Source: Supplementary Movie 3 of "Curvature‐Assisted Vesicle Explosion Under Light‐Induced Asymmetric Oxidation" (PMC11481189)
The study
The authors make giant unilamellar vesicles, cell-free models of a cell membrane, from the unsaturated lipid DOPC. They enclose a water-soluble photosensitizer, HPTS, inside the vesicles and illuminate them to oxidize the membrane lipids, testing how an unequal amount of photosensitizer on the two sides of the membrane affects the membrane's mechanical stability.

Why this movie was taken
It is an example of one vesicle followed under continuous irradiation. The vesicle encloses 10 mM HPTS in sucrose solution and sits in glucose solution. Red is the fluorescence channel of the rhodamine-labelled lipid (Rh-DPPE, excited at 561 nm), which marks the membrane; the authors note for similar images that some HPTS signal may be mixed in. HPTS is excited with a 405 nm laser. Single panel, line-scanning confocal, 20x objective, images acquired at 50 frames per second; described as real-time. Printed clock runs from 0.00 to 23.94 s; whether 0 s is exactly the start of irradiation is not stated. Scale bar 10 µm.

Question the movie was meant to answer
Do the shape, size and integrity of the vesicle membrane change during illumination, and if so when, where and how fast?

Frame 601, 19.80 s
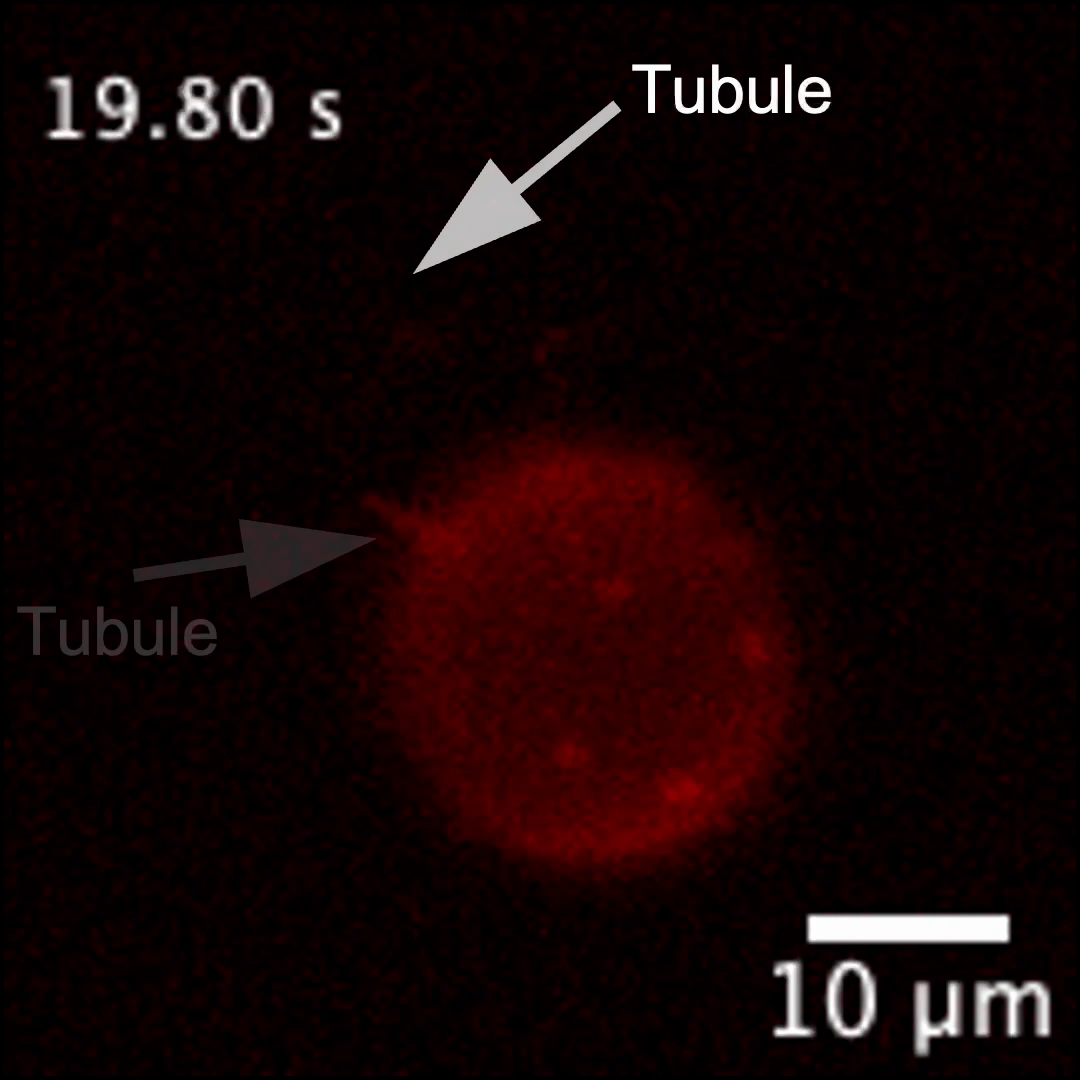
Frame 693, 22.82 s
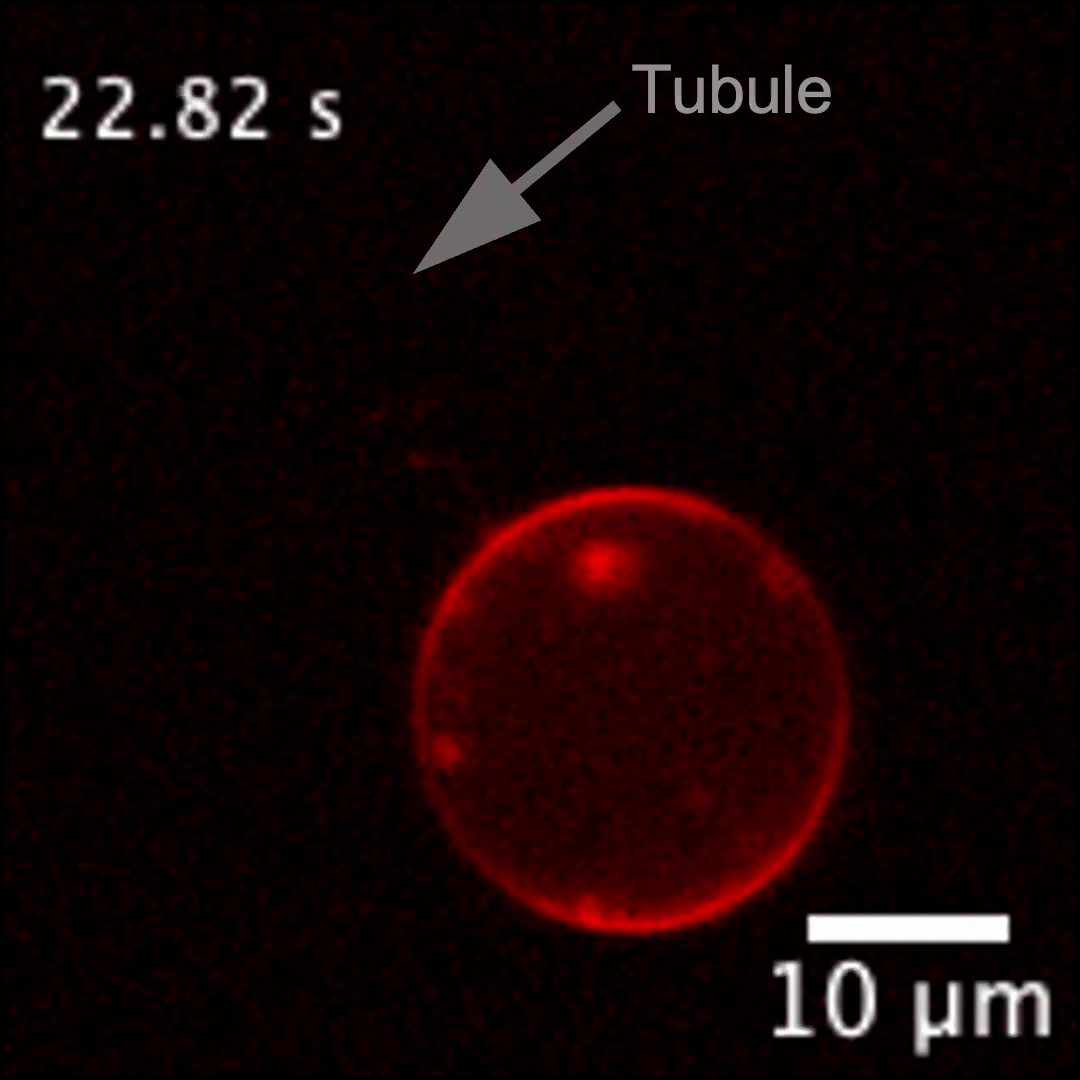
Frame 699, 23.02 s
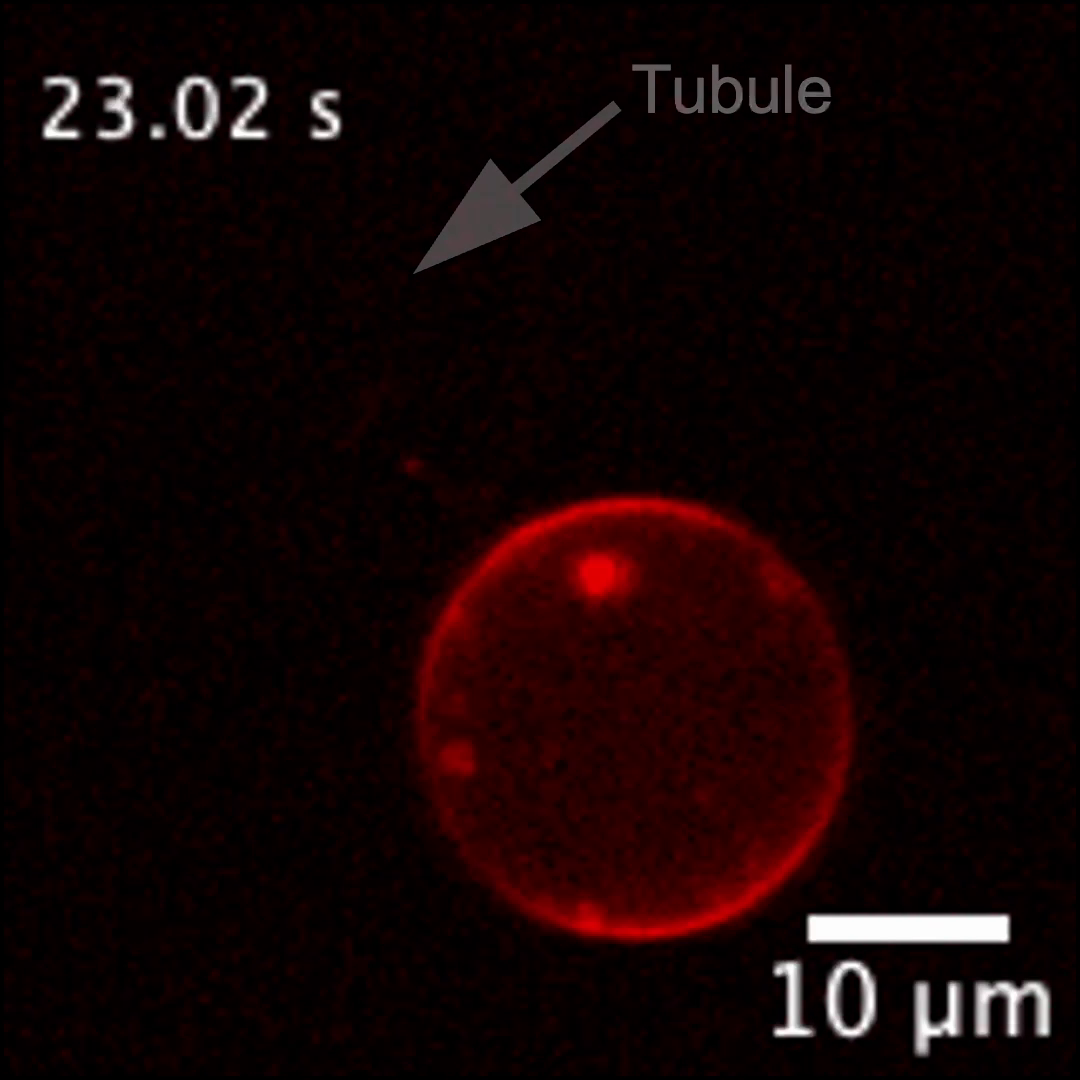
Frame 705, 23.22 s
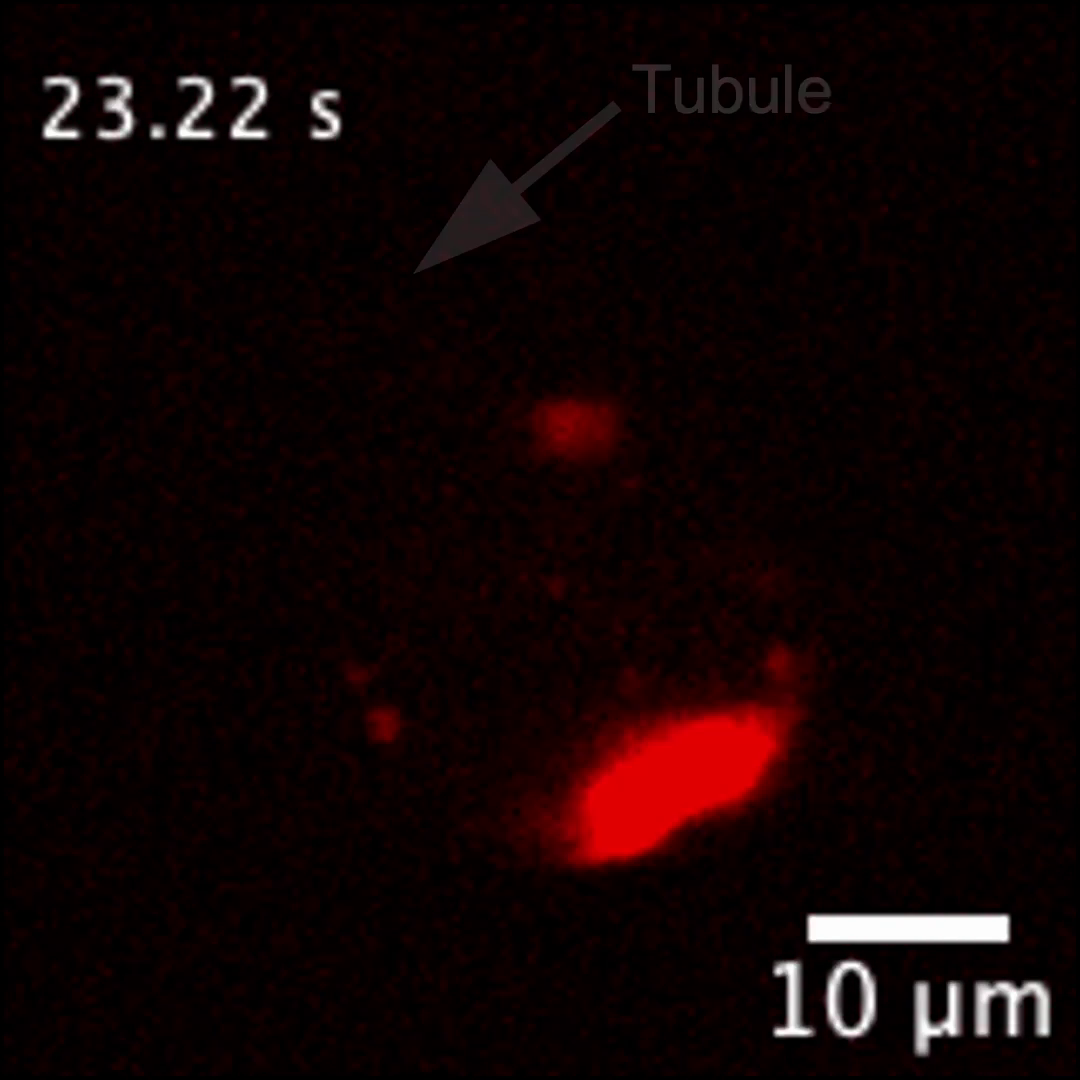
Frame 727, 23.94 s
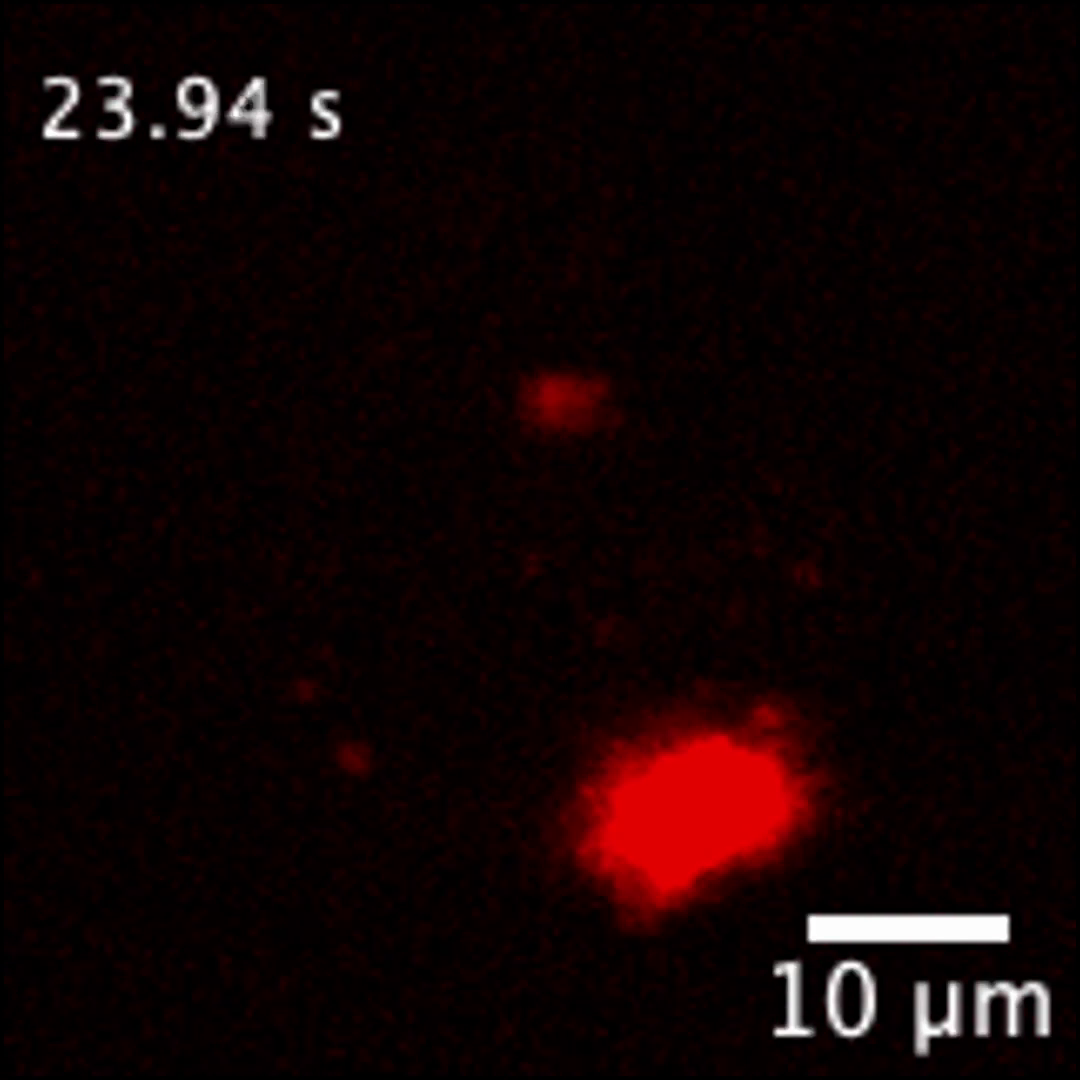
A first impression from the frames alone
A vesicle closed for 23 s loses its whole shell within about 0.2 s and leaves a dense clump instead of resealing. Seen: the bilayer is smooth and closed at 23.02 s. By 23.22 s only a saturated Rh-DPPE mass about 11 by 5 µm and scattered fragments remain. Notes from intermediate frames give a gap of about 14 µm at 23.10 s and thick rims retreating at roughly 120 µm/s each. Known: opening a pore releases membrane tension, and edge tension normally closes pores in ordinary phosphatidylcholine vesicles. Inference: something other than tension must feed the hole. Candidates are stored curvature that rolls the rims (the authors' 'curling mode') or a drop in edge tension caused by oxidized lipids. The thick rims and dense clump fit rolling, but saturation hides any roll.

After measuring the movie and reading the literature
Light-damaged model membrane peels open instead of resealing
In one vesicle, after about 23 seconds of illumination, a hole opens that never heals and in 0.2 s or less the membrane gathers into thick edges and then a dense clump, which is the "curling" explosion the authors made the movie to show.

First, what could not be tested: no movie shows a vesicle with HPTS on both sides, edge tension is not measured, and the rim is clipped and unresolved. Cause and rolling therefore rest on the paper, not on these pixels.

What is seen, in one vesicle: an ordinary phospholipid vesicle heals a hole because an exposed edge costs energy; this one does not. At 23.02 s it is a closed sphere of radius 10.6 µm. At 23.10 s a hole about 14 µm across faces the side where a tubule had been; at 23.16 s a dome of radius 6.4 µm sits between two bright rims; at 23.22 s a clump of 11.7 x 5.1 µm and a few fragments remain. Over the single measurable interval each rim moves about 127 µm/s. The change is continuous and well above frame-to-frame noise, and the vacated interior goes dark. The first reader saw this correctly.

Membrane collects at the rims: by 23.16 s they are three times larger than any bright aggregate in the 30 sampled frames before rupture. At 23.10 s they are not larger than such aggregates, so there only their position identifies them. Accumulation is not proof of rolling. A tight roll with the model's spacing should look about 2 µm wide; the rims are roughly that thick but about 5 µm long and splay outward.

Neither of the other two movies explodes. Movie 2 opens a pore, loses about 11% of its radius and recloses; Movie 1 is too short. At 10 mM the paper itself counts 16 explosions in 90 vesicles and 74 that only open transient pores.

The source paper reports the event. The movie's caption says the vesicle 'explodes in the curling mode'; Fig. 2C shows it, Figs 4 to 6 model it, Figs 3 and S8 plot its timing. The authors state that the curl is unresolved. The control the reader asked for is Fig. S5: one shown vesicle with HPTS on both sides survives 300 s, one with HPTS outside only explodes, without counts. That speaks against oxidation lowering edge tension as the only cause, though low edge tension drives similar bursting in charged vesicles.

I put curvature-assisted opening with rim accumulation at about 70% and a true spiral at about 40%. The finding is real, intended and already explained in print; the long, splayed rim is one frame's hint.

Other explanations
(1) Lower edge tension from oxidized lipids, no rolling needed. For: charged vesicles with low edge tension burst by unlimited pore growth in a few hundred ms (PMC8188222, PMC10919074); edge tension was not measured in this movie. Against: the one shown symmetric, also oxidized, vesicle stays intact; no tubule network is resolved. As main cause about 22%; as contributor likely. (2) Residual tension alone. For: tubules remove area before rupture. Against: Movie 2 also tubulates, shrinks about 11% and recloses (1 vesicle). About 4%. (3) Osmotic or sugar imbalance. Against: fits in focus give 10.5-10.7 µm from 10.7 s to 23.0 s, though a few percent strain would be near the fit error. About 3%. (4) Editing or focus artefact: continuous motion; under 1%. (5) Rim brightness is HPTS, not lipid. The authors warn of mixed signal; vacated lumen goes dark while rims brighten, so unlikely but not fully excluded.

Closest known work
PMC11481189 (source, opened): same movie, same event, same explanation; nothing of the main finding is left as new. PMC8188222 (opened in passages): charged vesicles burst by continuous pore growth in a few hundred ms; same failure to reseal, but electric pulse, low edge tension, tubular-network remnant. PMC10919074 (opened in passages): leaflet charge asymmetry and residual oil promote bursting; no light or oxidation. Mabrouk 2009 and Callan-Jones 2012 are cited by the source for curling; not opened, leads only. Left over: only the length and splay of the rim in one frame, which the paper shows in stills but does not discuss in the text I read.

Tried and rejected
Lipid conservation by summed signal: display clipped. Constant rim speed: one usable interval, not testable. Rim area versus a null: passes at 703, not at 701. Pore site set by tubule: matches in Movie 3 (-124 versus -131 deg), fails in Movie 2 (tubule right, pore top), 1 of 2. Tilted-ring explanation of long rims: disfavoured by mirrored splay. Radius fits in defocused frames (601: 8.6 µm) discarded. Searches on red-cell curling and oxidized-membrane edge tension found nothing closer.

